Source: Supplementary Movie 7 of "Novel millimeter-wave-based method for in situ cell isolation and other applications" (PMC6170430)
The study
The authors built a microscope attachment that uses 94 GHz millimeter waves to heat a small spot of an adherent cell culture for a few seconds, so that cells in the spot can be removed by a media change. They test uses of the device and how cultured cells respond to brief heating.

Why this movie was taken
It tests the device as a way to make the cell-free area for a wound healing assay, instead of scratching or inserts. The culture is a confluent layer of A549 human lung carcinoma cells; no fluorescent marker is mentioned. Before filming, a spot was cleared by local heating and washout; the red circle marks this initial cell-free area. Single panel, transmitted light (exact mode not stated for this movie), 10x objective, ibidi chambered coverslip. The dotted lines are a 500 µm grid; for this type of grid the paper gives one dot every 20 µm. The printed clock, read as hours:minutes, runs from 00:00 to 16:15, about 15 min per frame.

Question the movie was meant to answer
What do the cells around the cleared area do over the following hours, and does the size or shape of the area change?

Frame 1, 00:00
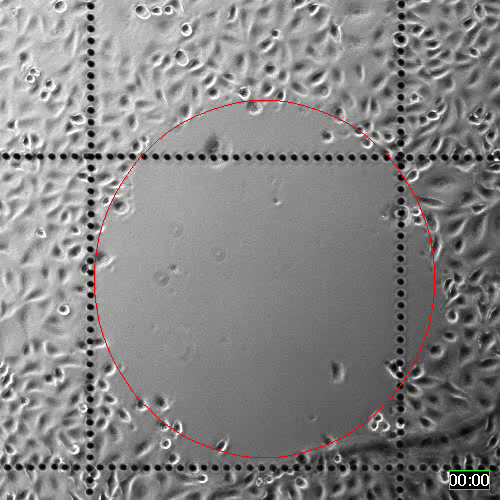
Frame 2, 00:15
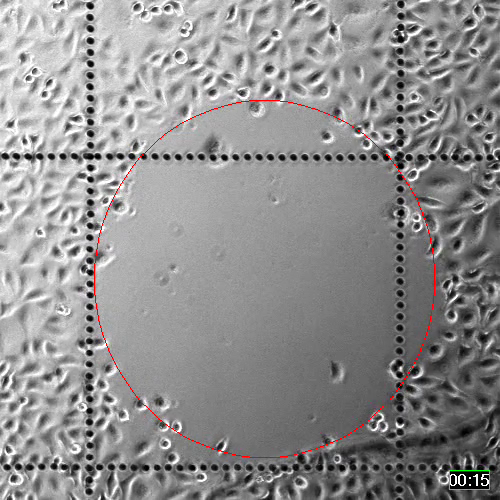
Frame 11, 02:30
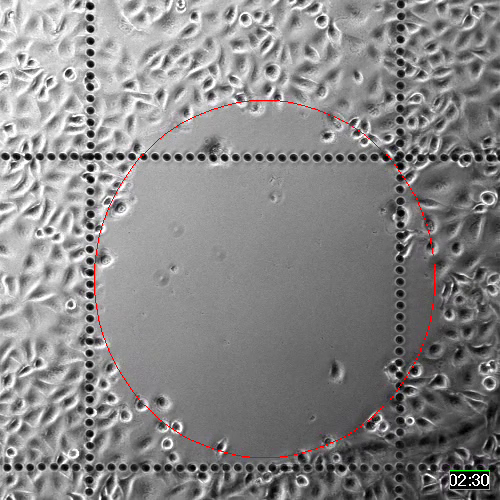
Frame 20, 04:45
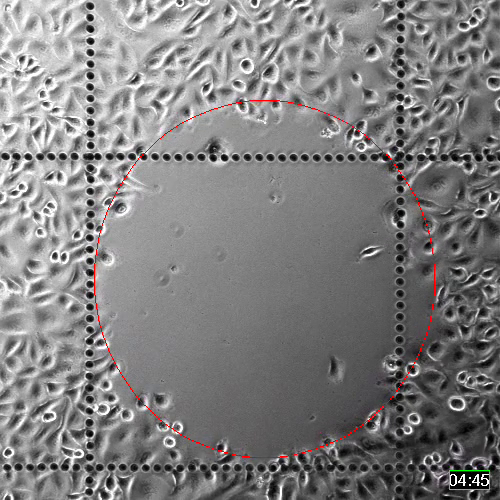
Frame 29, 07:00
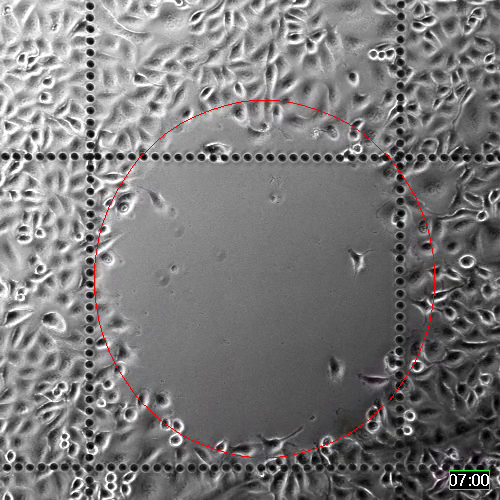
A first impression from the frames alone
Compact, apparently inert rim cells start to drift toward the gap only after followers surround them, as if carried by the stream. Seen: both cells hold position and keep the same fried-egg appearance for about 9 h without rounding, dividing or sending out obvious protrusions. After about 09:15, as neighbours pack around them, both shift inward, by very roughly 50 µm and 30 µm by eye, in the direction of the stream. This refines the notes, which treat the upper cell as a stationary obstacle. Inference: heat-damaged or dead cells still attached to the substrate or to neighbours may be dragged, which would make them passive reporters of the force the advancing cells exert. The alternative is slow recovery of motility in sublethally heated cells. The large round cell at the top shifts at a similar stage, so carriage may be general.

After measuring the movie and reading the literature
Late-moving rim cells look alive, not dragged debris
Two compact cells at the edge of a heat-cleared gap stay nearly still for about seven hours and then creep inward; both show moving edges of their own before that, clearly in one and weakly in the other, so they look like live slow starters rather than dead cells, though whether neighbours help to pull them is untested.

The tests that would settle who does the pulling (viability dye, traction, an unheated control gap) do not exist for this movie, so cause is untested. What can be checked is whether two compact rim cells were inert before they drifted into the gap.

The drift is real in 2 of 2 cells. Their nuclei can be followed without a swap and end 58 and 35 µm further into the gap in x, while debris on the glass moved under 1 µm. Both were nearly still early on. Movement began at about frames 27-32, depending on the fit, roughly 06:30-07:45, not after 09:15.

Inertness is not supported. Before moving, the lower cell had gap-side image change above every empty patch in 20 of 20 intervals, and fixed debris in none; enlarged frames show changing ruffles around a thin lamella. The upper cell is weaker evidence: 13 of 20 intervals, and only 8 of 20 in an outer ring, although a lamella and some ruffles are visible. Both change shape later. These are features of live attached cells, but viability is inferred: a source figure shows some lethally heated U2OS cells still spread at 2 h, though by about 16 h heated cells are rounded.

Several measurements speak against a simple story of self-propulsion. The front further down the left margin starts earlier, with best-fit breaks at frames 14, 18 and 21 (the last poorly constrained), so these cells lag it. A neighbour sliding past the upper cell starts at frame 26, one frame before it, and stays 22-23 µm away until about frame 32. That is what partial pulling would look like. Yet the neighbour then leaves, reaching 67 µm, while the upper cell keeps moving, and their step-by-step velocities correlate only weakly (0.22-0.49). The lower cell's neighbour was not tracked.

Crowding alone does not sweep cells inward: three selected rim cells moved only about 7-16 µm. Three cells cannot exclude carriage elsewhere, and the large round cell at the top may be carried late.

I therefore put live cells at about 90%: 55% mainly self-moving, 35% materially pulled. The paper states that border cells survive and migrate, but Figs 4, 5 and 7 and Supplementary Figs 2 and 3 give no tracks. Followers mechanically promoting protrusion of margin cells is published. What remains is a description of two late starters in one movie, of low interest.

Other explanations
1. Passive carriage of dead or inert cells (about 7%). FOR: inward drift begins when neighbours are alongside, in 2 of 2; Supplementary Fig. 3 shows some lethally heated U2OS cells still spread at 2 h, so spreading alone does not prove life. AGAINST: edge activity before movement, shape change, 16 h of attachment. Also, crowded rim cells need not be carried: 2 small rim cells moved only about 7 and 14 µm in total (frames 20-66 and 20-60), and a lower-left one 7.8 and 13.8 µm in x and y. That is 3 selected cells, not a survey, and it does not show they are equally attached.

2. Live but pulled by neighbours (about 35%). FOR: onset within about one frame of the passing neighbour and constant spacing early on (upper cell only). AGAINST: spacing then grows to 67 µm while the upper cell continues; step-by-step velocity correlation is only 0.22-0.49 at lags of -2 to 2 frames, with no clear leader. No equivalent track was made for the lower cell's neighbour.

3. Slow recovery from sublethal heating (about 20% as a cause of the delay; compatible with the best explanation and with 2). FOR: rim position, compact shape, start later than the nearby front. AGAINST: already active at frame 1 in the lower cell. No dose or unheated control.

4. The ruffles belong to another thin cell underneath (about 10% for either cell). FOR: the lower cell later abuts a large flat cell. AGAINST: they surround this cell at early frames.

5. Drift or misidentification (under 2%).

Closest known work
Nearest: PMC6110746 (opened, passages read). In MDCK/HaCaT wound margins, followers pull on a future leader and promote its polarisation and protrusion. Same: margin cells differ in when they become motile, with neighbours mechanically involved. Differs: forces measured, other cell lines, no heat. Left as new: only the description of two late-starting A549 cells at a heat-made gap.

PMC3167843 (opened, passages read): microfluidic wounds separating free space from damage, including a peroxide-made apoptotic border of 1-4 rows; lysate and ROS inhibited movement. Same: damaged-rim question. Differs: no heat; the passages read do not follow single dead cells being carried.

PMC8918985 (opened, passages read): poorly adherent followers in fish keratocyte sheets. Differs: followers, no damage.

PMC7723264 (search abstract only): keratinocytes bypass immobile obstacles.

PMC6170430 (source): border-cell migration stated, no tracks.

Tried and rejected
Withdrawn: that the two cells start together with the whole left margin; 3 of 3 lower-left front segments have earlier best-fit breaks, one with a range overlapping theirs. Carriage as general: not seen in 3 of 3 selected rim cells, too few to exclude it. Large round top cell as a parallel: it contracts from flat to round while isolated, frames 20-40; its later shift, with the front behind it, fits carriage, but its centroid is distorted by grid dots. Ring activity for the lower-left rim cell is low (above the empty maximum in 18 of 27 intervals, 6 of 27 in the outer ring, 0 above twice empty). Debris exceeded the empty maximum in 3 of 27 intervals there, so that count has some false positives. Movie 8 tracking: 52 of 170 cells kept, no usable carriage test. Front beside the upper cell is unreliable late. Searches gave no direct match.

